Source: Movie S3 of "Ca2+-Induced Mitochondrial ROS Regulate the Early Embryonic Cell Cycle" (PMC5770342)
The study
The authors work with Xenopus laevis oocytes, eggs and early embryos. They use fluorescent sensors, chemical inhibitors and injected RNAs to study reactive oxygen species and calcium around fertilization and egg activation, and the early cell cycle. Eggs can be activated without sperm by a needle prick or a laser wound.

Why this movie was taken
It tests the laser wound, used to mimic prick activation, in oocytes at two stages. Immature oocytes come from the ovary; mature ones have been treated with progesterone. Oocytes were injected either with mCherry, a red fluorescent protein that does not sense calcium (control), or with R-GECO, a genetically encoded red calcium sensor that gets brighter when calcium rises. Images are greyscale. The movie opens with a title card for the mCherry-injected oocytes; the caption also lists an R-GECO part. In the labelled view, the immature oocyte is on the left and the mature one on the right. No clock or scale bar is seen in the two frames checked, and the frame interval is not given.

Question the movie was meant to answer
How does the fluorescence of each sensor behave after a laser wound, and does it differ between immature and mature oocytes?

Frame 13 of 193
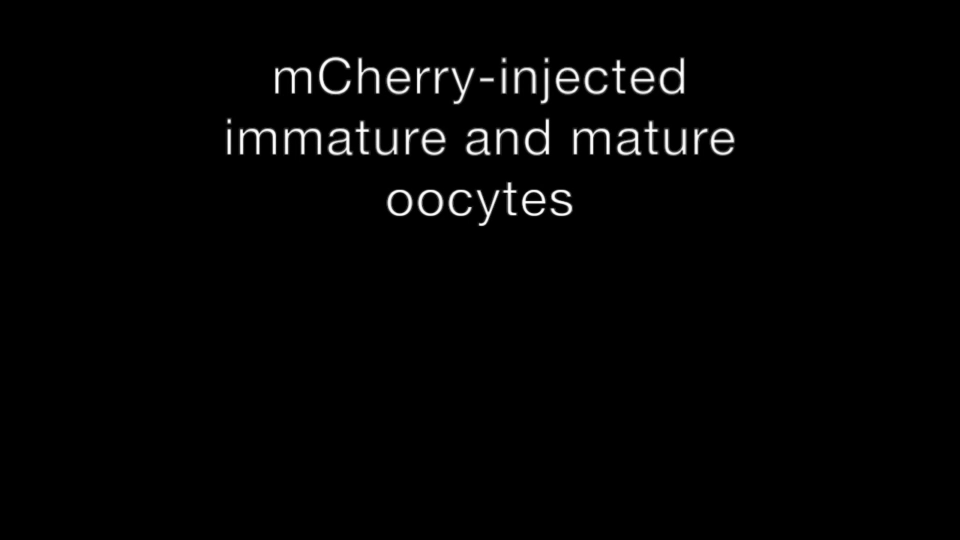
The Xenopus oocyte is a giant single cell, over a millimetre across, with a cortex that can turn a local injury into a calcium response. Immature oocytes from the ovary are arrested in prophase of meiosis I. Progesterone drives them through maturation to arrest at metaphase II, where high Cdk1 and Mos-MAPK activity hold the cycle until calcium rises. From other work, maturation reorganises the endoplasmic reticulum, sensitises IP3 receptors and removes plasma-membrane calcium extrusion, so a mature cell can carry a sweeping, sustained wave that triggers cortical granule release and meiotic exit. A prick or laser wound starts this without sperm, probably because calcium enters through the torn membrane and recruits release from internal stores.

The experiment asks whether wounding raises calcium, and whether only the mature cell propagates it. The mCherry control comes first: because mCherry does not sense calcium, any change in its signal after wounding would point to bleaching, cytoplasmic movement or cell contraction, all of which could also affect R-GECO.

No oocyte is on view yet; the title card announces only the mCherry-injected immature and mature cells, so their resting state and any wound response remain unknown.

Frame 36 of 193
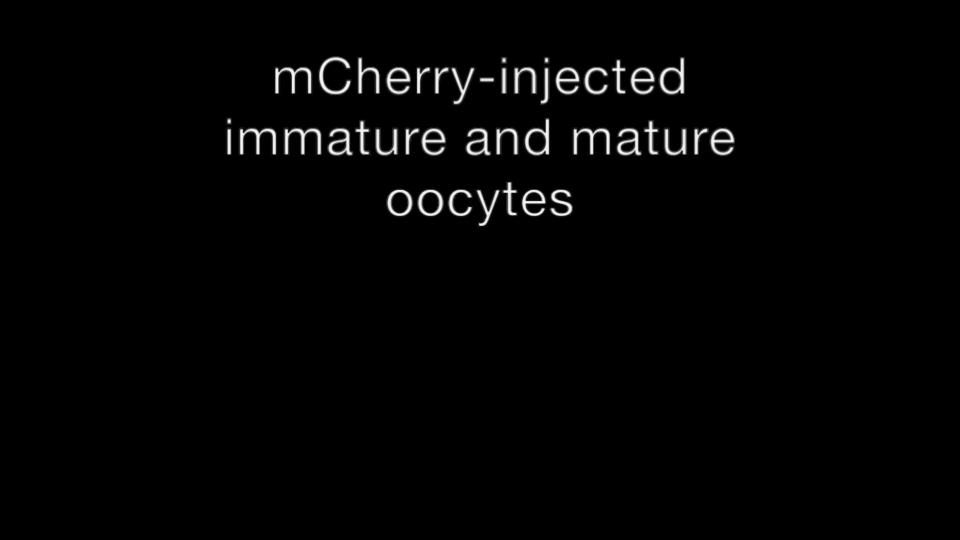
The oocytes are still not on view: the title card for the mCherry-injected pair persists unchanged, so this interval says nothing about their resting fluorescence, the wound or any response. These frames are not a quiet baseline, because no cell was being shown.

When the pair appears, mCherry should report mainly how much fluorescent protein lies in the imaged layer of each cell. The two stages may differ in brightness even at rest, since expression and the pigment and yolk that absorb or scatter light can vary between cells and shift with maturation; such a difference would not mean different calcium. The useful comparison will be each oocyte with itself before and after wounding. A dark spot confined to the wound would probably mean bleaching or lost cytoplasm, whereas a change travelling away from it would point to movement or contraction of the cortex.

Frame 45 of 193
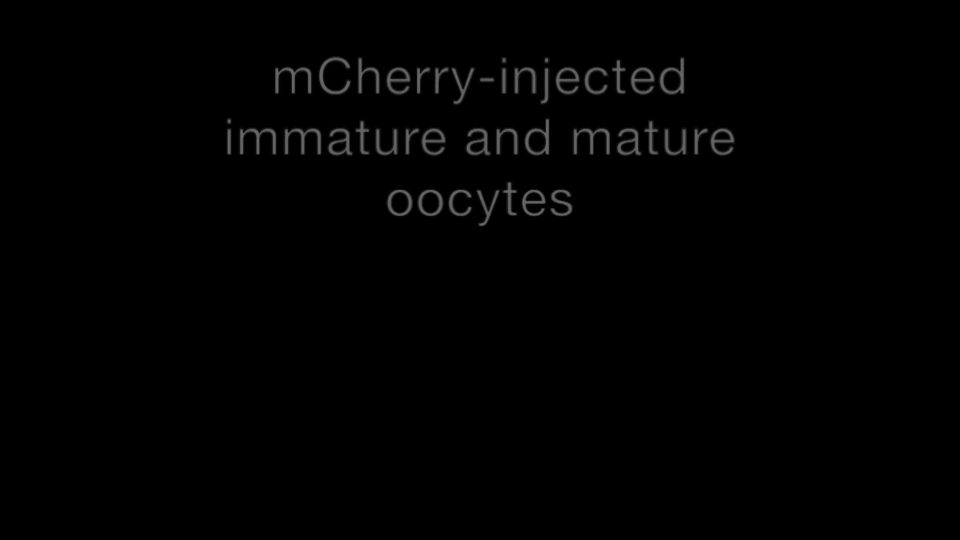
The oocytes remain out of view: only the title card is fading, so this interval adds nothing about their resting state, the wound or any response. The dimming belongs to the edit and is not loss of mCherry signal. If the oocytes then fade in the same way, their first apparent brightening should not be read as biology either; a baseline starts only once both cells hold a steady level.

One limit of the control is worth having in mind before they appear. mCherry can expose bleaching, movement or leakage, but a flat mCherry trace would not show that a cell failed to respond. The same wound could still raise calcium in either oocyte without this protein registering it. Whether the stages differ in calcium therefore has to wait for R-GECO.

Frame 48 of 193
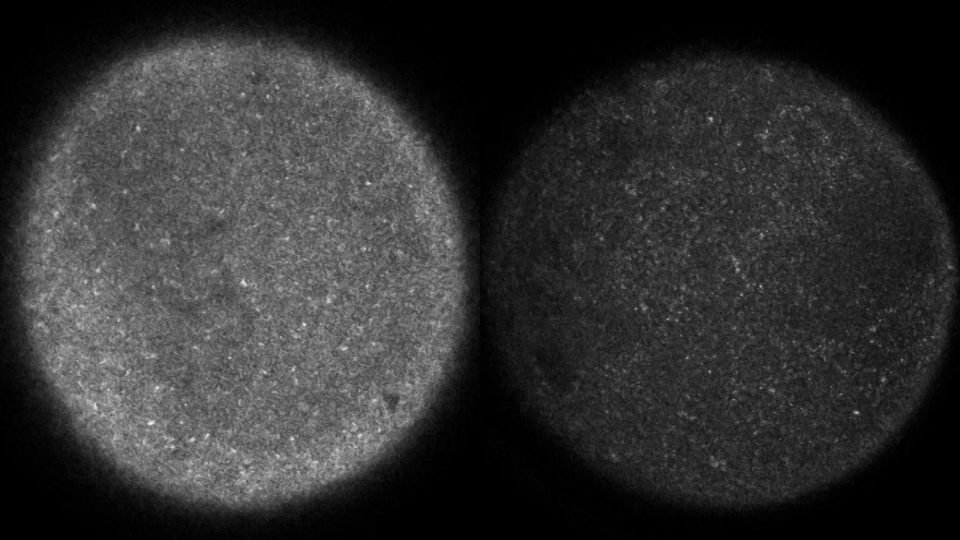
Both oocytes are now on view, apparently intact and with no recognisable wound response, so this is probably the start of their mCherry baseline. The immature oocyte glows more strongly and fairly evenly, brightest toward part of its margin; the mature one is dimmer and patchier, with scattered bright specks. Since mCherry does not sense calcium, this difference says nothing about resting calcium. It more likely reflects how much protein each cell made and how pigment and yolk screen it, and maturation may contribute by reorganising the cortex.

The fine mottling in both cells fits cytosolic mCherry filling the spaces between yolk platelets and pigment granules, which exclude it. The specks may be protein aggregates or mCherry held in vesicles. The immature oocyte has a small dark spot near its edge, which could be pigment, an injection scar or a wound; one frame cannot tell, and only later change there would implicate the laser.

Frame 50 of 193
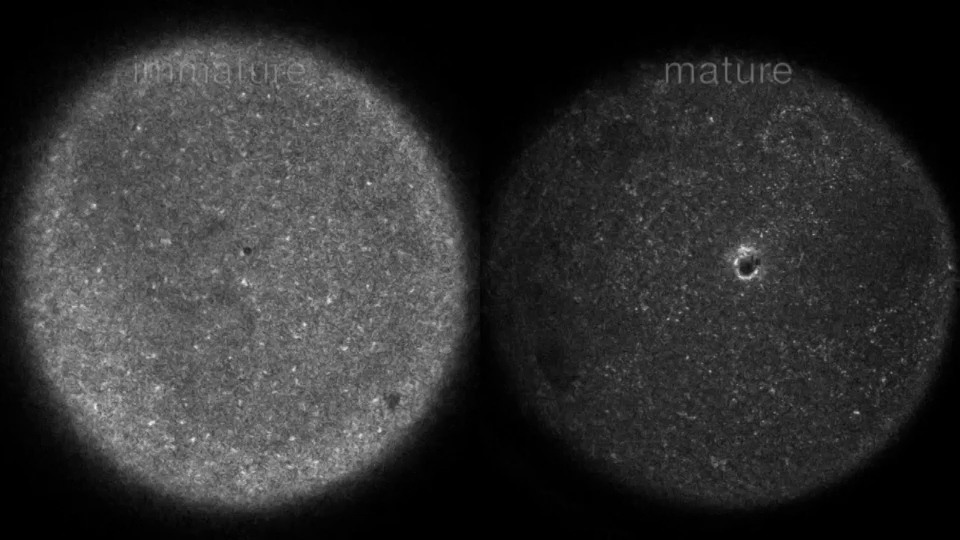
The laser has now wounded both oocytes, and each shows damage only at the target so far. Within one frame step, the immature cell gains a small, clean dark pit near its centre, while the mature cell gains a wider one with a bright, ragged rim. The dark cores probably mark ablated or bleached cortex, where mCherry was destroyed or cytoplasm displaced.

Because mCherry does not sense calcium, the mature cell's rim cannot be read as a calcium rise. Cytoplasm or membrane piled up by the blast, or heat-damaged, autofluorescent material, could explain it; an early contractile response is possible, but one frame cannot show it. The larger injury may reflect a softer cortex after maturation, or simply different laser delivery or focus.

Away from the wounds neither oocyte brightens clearly, and no wave of mCherry signal leaves either site. The immature cell's older dark spot near its margin is unchanged, so it was not the wound.

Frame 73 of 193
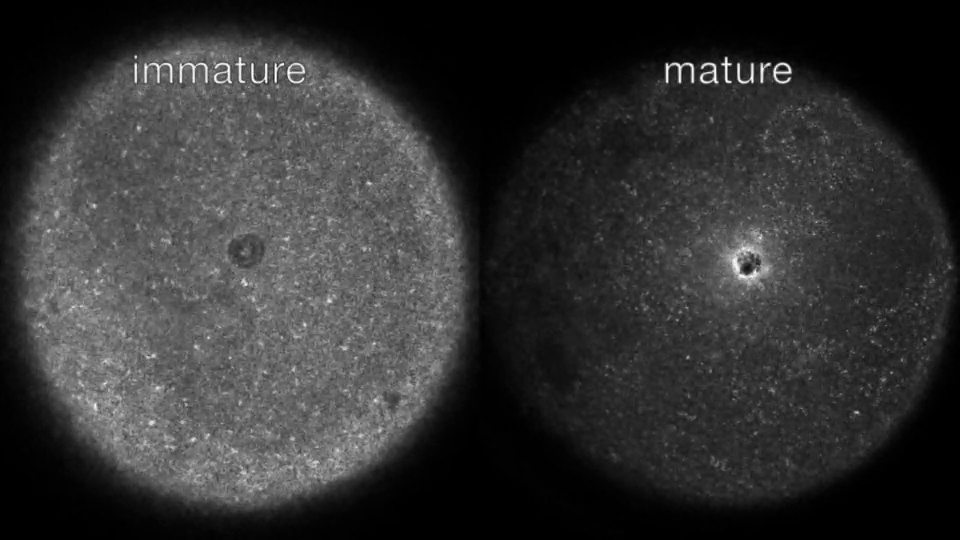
The mature oocyte gathers mCherry signal around its wound, while the far cortex does not brighten. A diffuse halo builds fast outside the ragged rim, then slows and stays local, and mottled material appears in the dark core. Since mCherry does not sense calcium, cytoplasm is probably welling up at the injury; displaced pigment or a raised cortex could also expose more protein. Specks beyond the wound margin stay in place, so the surrounding cortex is not being hauled inward in bulk. In other work, wounded Xenopus oocytes build a ring of actin and myosin that closes on the hole (PMC10918254), but neither is labelled here. The hole does not clearly close.

The immature oocyte's first small pit fills within a few images, as expected if fluorescent cytoplasm returns when the breach reseals. A wider dark disc with a brighter centre then emerges at the same site and deepens gradually. That slow growth suggests a delayed response of the cell to one wound rather than a second laser hit; the disc may be repair material or altered cortex that excludes mCherry. No bright halo like the mature cell's forms around it.

For R-GECO, a modest glow beside a mature wound could therefore be non-calcium; a cell-wide wave would not be explained this way.

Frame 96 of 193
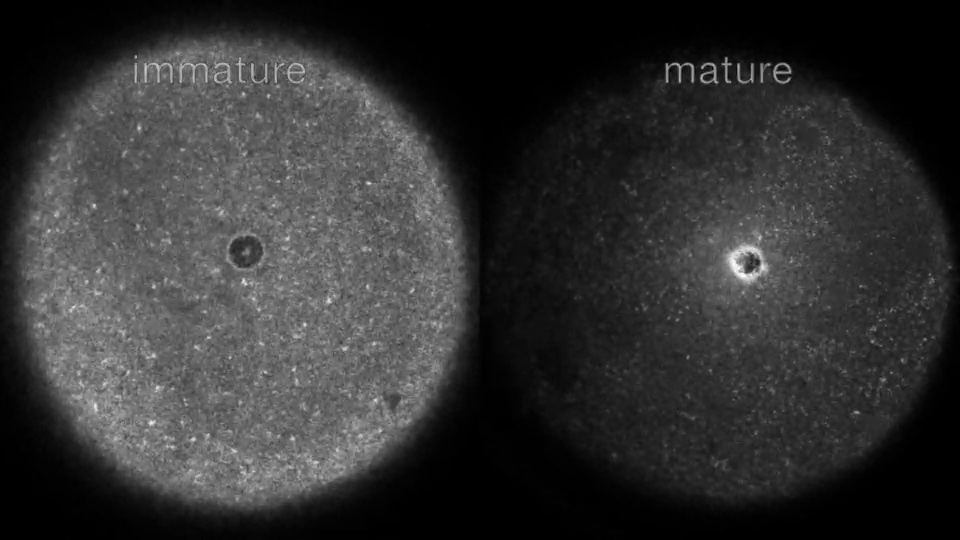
The mature oocyte thickens the rim of mCherry signal at its wound into a more continuous collar, but the halo around it has almost stopped growing. The halo grows smoother and fades with distance, and never becomes a travelling front. Cytoplasm has probably welled up, or the cortex risen and pulled pigment aside, around the hole. Fine material right beside the collar creeps slightly inward, while specks farther out stay put and blur, so any cortical flow is confined to the wound margin. The core stays open but begins to narrow late in the interval as mottled material fills part of it. The far cortex does not brighten, so nothing here mimics a cell-wide wave.

The immature oocyte's dark disc deepens gradually and gains a thin bright edge, then starts to shrink. Its area falls by about a seventh from its widest, so the wound has begun to draw in although it has not healed. A closing contractile ring would fit, as known in wounded oocytes (PMC10918254), but actin and myosin are not labelled. Cytoplasm gathered at the margin could explain the bright edge.

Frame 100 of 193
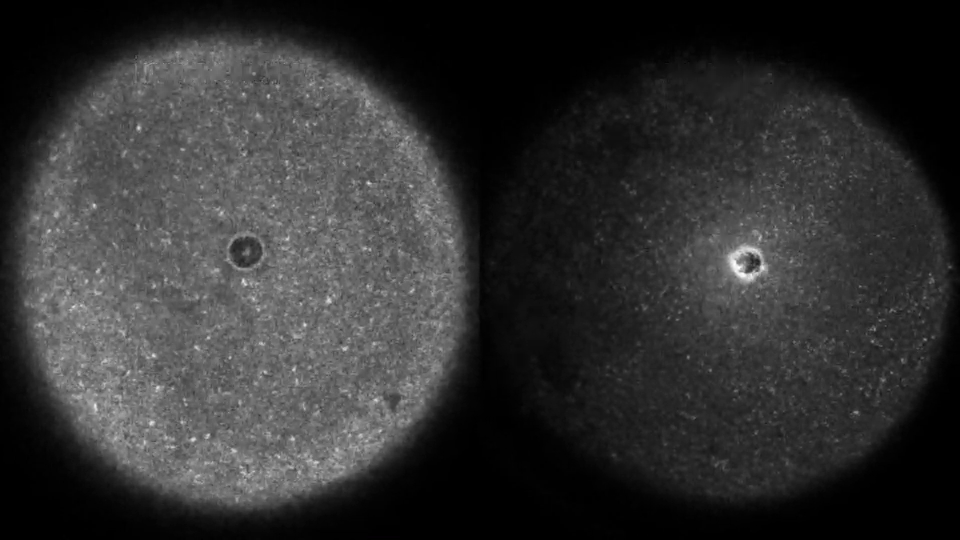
Both oocytes continue the slow narrowing of their wounds over these few frames, with no other clear change. The mature cell holds its collar of mCherry signal around a mottled core that is slightly smaller, and its halo still fades with distance without reaching the far cortex. The immature cell's dark disc also shrinks a little inside its bright edge. Each opening loses only about a twentieth of its area, so closure is gradual and incomplete. Whatever raised the local signal in the mature cell, probably cytoplasm welling up or a lifted cortex, is no longer adding to it.

So far the control shows that wounding alone can give a lasting local rise in red signal in the mature oocyte, but no cell-wide wave. The surrounding specks have also stayed in place throughout, so this cell shows no cell-wide cortical contraction. Because mCherry is blind to calcium, the control cannot say whether this oocyte raised calcium or activated.

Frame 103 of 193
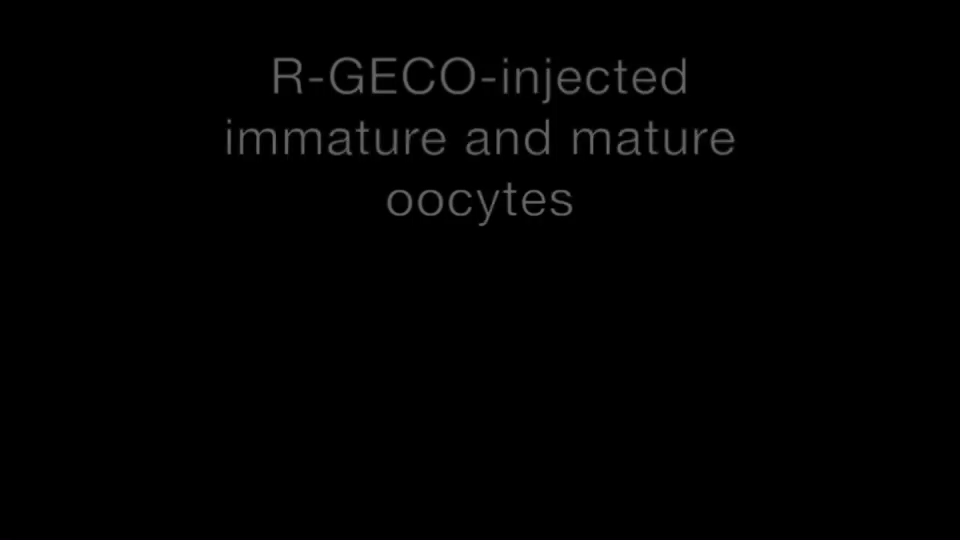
The mCherry control ends with both wounds still open, and no oocyte is on view now: a title card introduces R-GECO-injected immature and mature cells. These should be different oocytes, so their brightness cannot be compared directly with the control pair.

R-GECO joins a red fluorescent protein to calmodulin and a calmodulin-binding peptide; when calcium binds, the protein refolds and brightens. From other work, egg calcium rises from a few hundred nanomolar to about a micromolar at activation, a range this sensor can report. A calcium wave should therefore appear as a front leaving the wound and crossing the cortex, which mCherry did not show.

The control has limits: R-GECO also responds to pH and can brighten briefly under blue or violet light, whereas mCherry is much less sensitive to either. A flash confined to the laser target would be weaker evidence for calcium than a spreading front.

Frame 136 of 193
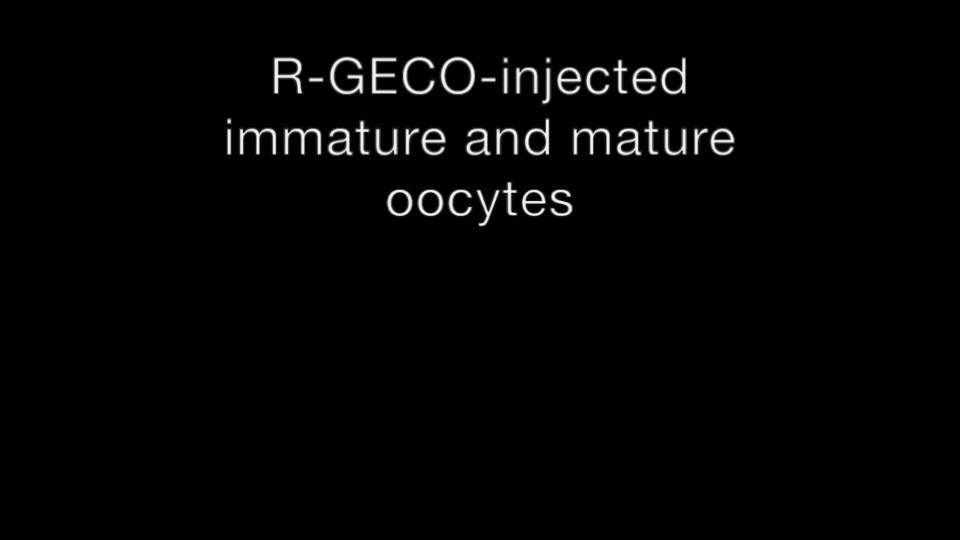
The R-GECO-injected oocytes are still not on view: only their title card is shown, so this interval gives no resting calcium signal, wound or response.

When the cells appear, the stages could differ in how far calcium spreads rather than in whether it rises at all. In other work, wounded immature Xenopus oocytes also take in calcium through the torn membrane, and this local rise helps drive actin assembly around the hole. Pumps and less sensitive IP3 receptors probably keep it from spreading. In activated mature eggs, each region's release triggers the next, so the wave crosses the cell over minutes without fading much. A glow that weakens with distance would therefore suit entry and diffusion, while a front that stays strong far from the wound would suggest regenerative store release. With no known frame interval, its speed cannot be measured.

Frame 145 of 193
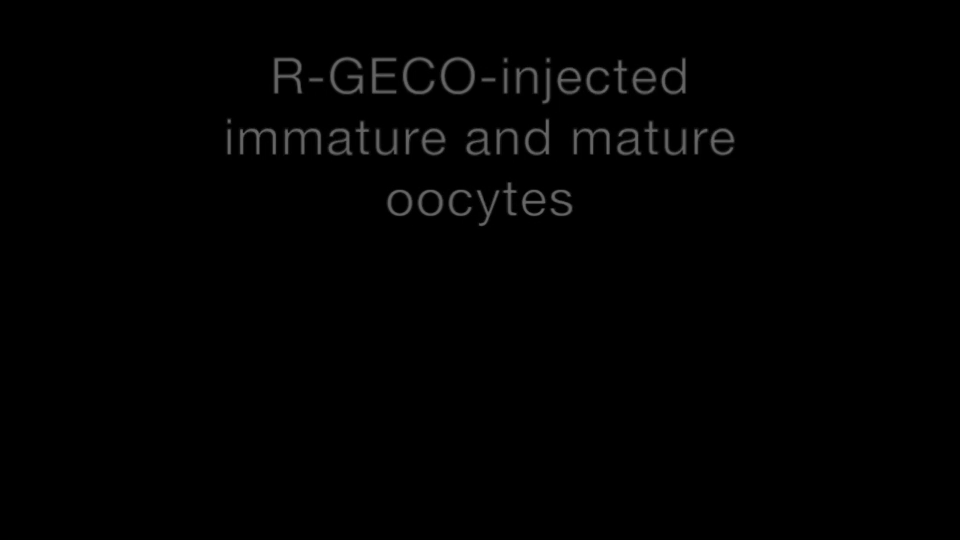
The R-GECO-injected oocytes are still out of view: only their title card fades, so this interval shows no resting calcium signal, wound or response, and the dimming is not a fall in calcium.

Once they appear, each cell's resting glow will mix two things, how much sensor it made and how much of that sensor has calcium bound. A dim oocyte could therefore have low calcium or simply little R-GECO, and only its change after wounding separates these. A mature cell that is already bright before the wound might have been activated by handling or injection, which would leave less room for a further rise.

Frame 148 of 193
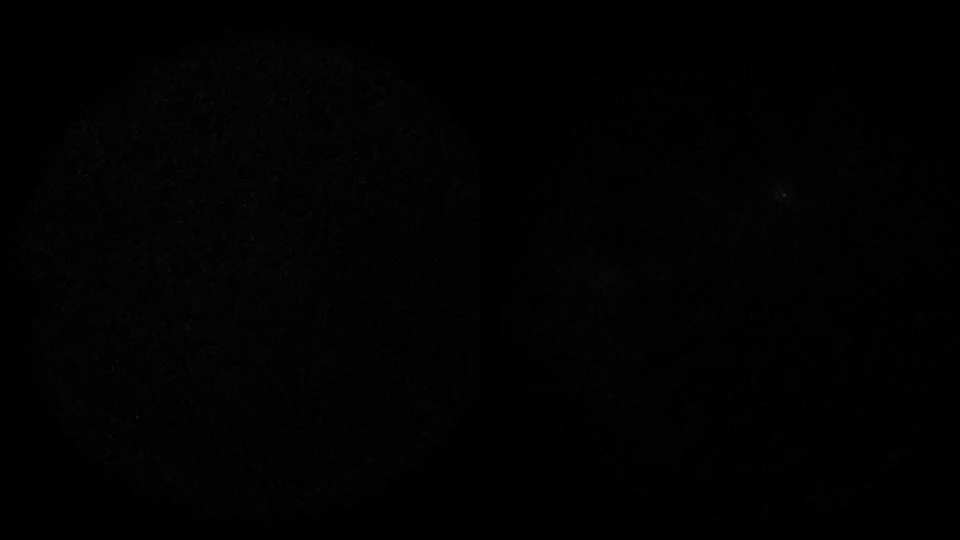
Both R-GECO-injected oocytes are now faintly on view, with no recognisable wound or calcium front, so this is probably the resting state before the laser. Neither cell stands out as strongly lit. That fits low resting calcium with most of the sensor unbound, although low expression would look the same, and it gives no sign that the mature oocyte has already activated.

The immature oocyte glows weakly and evenly. The mature one is dimmer overall but patchier, with one small bright spot and a diffuse brighter area toward the side facing its neighbour. The spot could be aggregated sensor, an autofluorescent granule, an injection scar or a local calcium source; the broader patch may be uneven sensor or thinner pigment. Only a change over time could implicate calcium, and a steady baseline has yet to be shown.

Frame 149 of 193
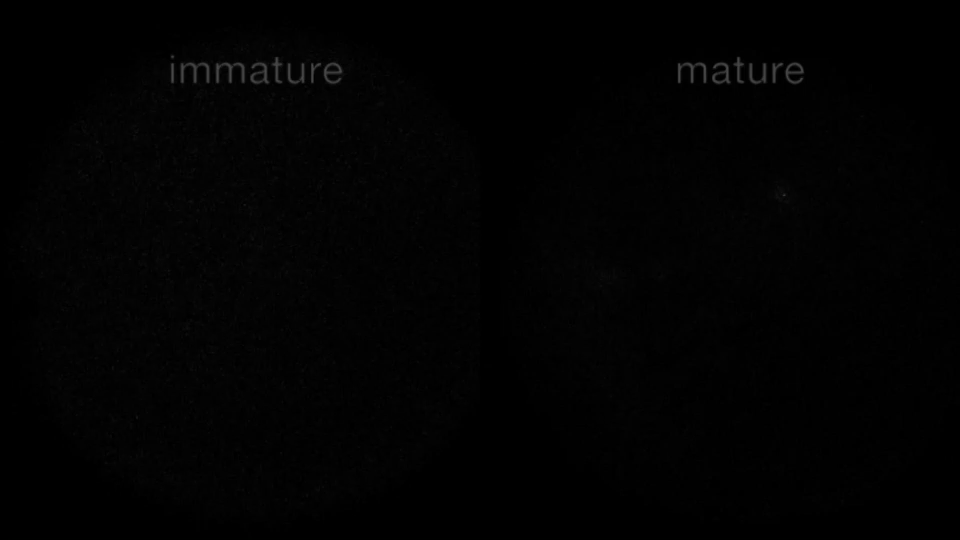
This frame adds no new time point for the R-GECO-injected oocytes: the same image is held while the labels appear. The unchanged bright spot and broader glow in the mature cell therefore cannot tell a fixed granule or uneven pigment from a calcium source, and the unchanged immature cell is not evidence of a steady resting level.

The control and sensor parts each offer only one distinct image before the wound, so resting calcium is a single snapshot. In that snapshot no wound, flash or front is present, and the dimness is the oocytes' own signal on this display rather than an effect of the edit. Little calcium-bound sensor at rest, or low expression, could explain it.

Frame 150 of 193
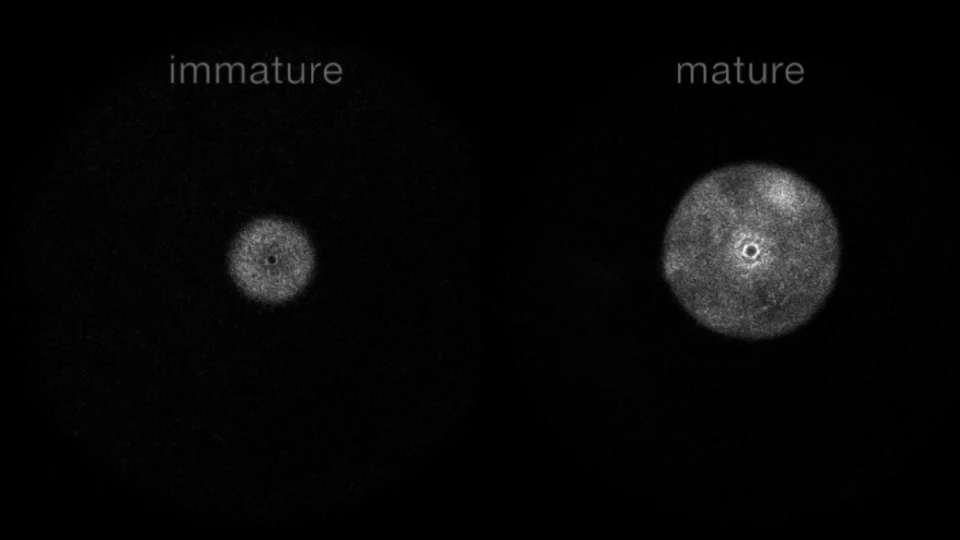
The laser has now wounded both R-GECO oocytes, and calcium rises in each as a nearly circular disc around a dark, ablated core. Neither mCherry cell showed such a disc. The mature cell's disc is already about twice as wide, so its calcium has probably spread faster, if both wounds were made together. The strong rise shows that sensor was plentiful, so the resting dimness now looks like low calcium rather than low expression.

Both discs stay bright almost to a sharp edge. Stores releasing calcium in relay would give this, but so would calcium entering at the wound and saturating the sensor. In the study's companion recordings, mature oocytes carrying IP3 phosphatase make a bright local disc after wounding with no wave, so a disc alone does not prove a relay. Violet-light photoactivation over a circular target remains possible until the edges are seen to advance.

Inside the mature disc, the old bright spot brightens as a patch, fitting extra sensor or thinner pigment there. The bright ring hugging the core may be partly non-calcium, as in the control.

